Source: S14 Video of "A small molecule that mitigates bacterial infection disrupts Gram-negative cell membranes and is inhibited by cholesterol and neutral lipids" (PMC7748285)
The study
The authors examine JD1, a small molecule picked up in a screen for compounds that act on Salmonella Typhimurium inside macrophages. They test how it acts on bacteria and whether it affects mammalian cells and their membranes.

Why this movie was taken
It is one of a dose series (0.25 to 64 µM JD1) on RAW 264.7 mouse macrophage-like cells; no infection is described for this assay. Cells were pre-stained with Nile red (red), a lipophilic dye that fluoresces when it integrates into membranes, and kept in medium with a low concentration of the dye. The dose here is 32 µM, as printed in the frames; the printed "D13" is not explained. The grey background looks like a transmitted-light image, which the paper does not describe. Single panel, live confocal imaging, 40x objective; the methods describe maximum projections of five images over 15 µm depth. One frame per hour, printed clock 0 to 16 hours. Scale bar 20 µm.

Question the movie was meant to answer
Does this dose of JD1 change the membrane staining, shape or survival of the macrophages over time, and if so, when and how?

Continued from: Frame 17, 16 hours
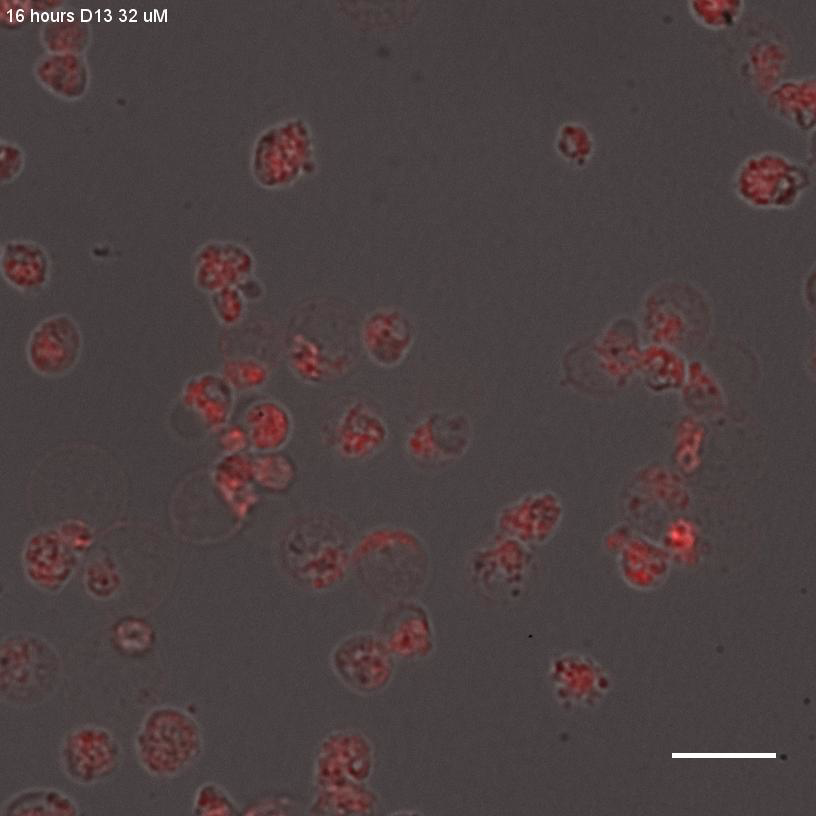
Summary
RAW 264.7 macrophages keep their shape through actin-driven ruffling and adhesion, and hold their volume by pumping ions across an intact plasma membrane. Nile red reports where their lipid lies. At the first frame most cells were intact and ruffled. About an hour later they had rounded and lost their fine projections, and some blebbed. By about 2 hours some cells had fragmented and three had ballooned to about 20 µm; an hour later a dozen or more had, with thin envelopes around or beside granular, Nile red-positive remnants. This fits water entry, escape of cytosol and collapse of organelles after the membrane barrier failed. Most remaining cells failed by about 5 hours, a few lasted to 6, one to 7, and the last sharp-edged cell had collapsed by 8. From then on the remnants only drifted or decayed slowly, without respreading or ruffling, while several envelopes shrank, the clearest to about half their earlier volume. The clock prints each even hour twice, but the frames are hourly.

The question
Yes, with limits on cause. Under 32 µM JD1, staining, shape and survival all changed severely. Rounding came within about an hour, blebbing, fragmentation and ballooning from 1 to 3 hours, and nearly complete loss of intact-looking cells between 3 and 8 hours. Nile red moved from a broad cytoplasmic pattern into collapsed granular remnants and persisted there to 16 hours, so much of the staining was reorganized rather than lost; its early dimming also occurs at harmless doses. The companion movies act as dose controls: cells multiply through 16 hours at 0.25 µM, survive at 4 µM, mostly stay whole at 16 µM, and become granular remnants within about 3 hours at 64 µM. Dye, imaging and handling are shared, so the steep dose dependence points to JD1, although vehicle content could rise with dose and no vehicle movie of this assay is available. In other work JD1 kills cultured cells from about 10 µM and mammalian cholesterol and neutral lipids appear to protect host cells [PMC8510524]. This movie cannot separate direct membrane damage from metabolic failure or regulated death, and without a viability dye death is inferred from morphology.

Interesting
1. Many dying cells ballooned, but some collapsed without a visible balloon, and balloons lasted for hours while slowly shrinking. The ballooning is clear; the mechanism is a guess. In other macrophages, ballooned membranes persist when glycine or loss of NINJ1 blocks final rupture [PMC9754625], so a balloon alone does not prove a torn membrane. Propidium iodide, LDH release, osmoprotectants, glycine, and NINJ1- or gasdermin D-deficient cells would separate leakage, swelling and regulated rupture.

2. Neighbouring cells died hours apart, and some in the central cluster outlasted isolated cells. The spread is clear, but protection by contact is only weakly supported, given the field shift and few cells. Tracking at minute intervals across plating densities, with a cell-cycle reporter and mitochondrial potential dye, could identify what sets susceptibility.

3. Some late survivors concentrated Nile red, and the last compact cell held a large internal compartment. In the 16 µM companion movie, cells that stay whole gain bright Nile red spots over many hours, so lipid droplet accumulation under sublethal stress is plausible; crowding by shrinkage or vacuolation remains possible here. BODIPY 493/503, lysosome and nuclear markers, and three-dimensional imaging would distinguish these.

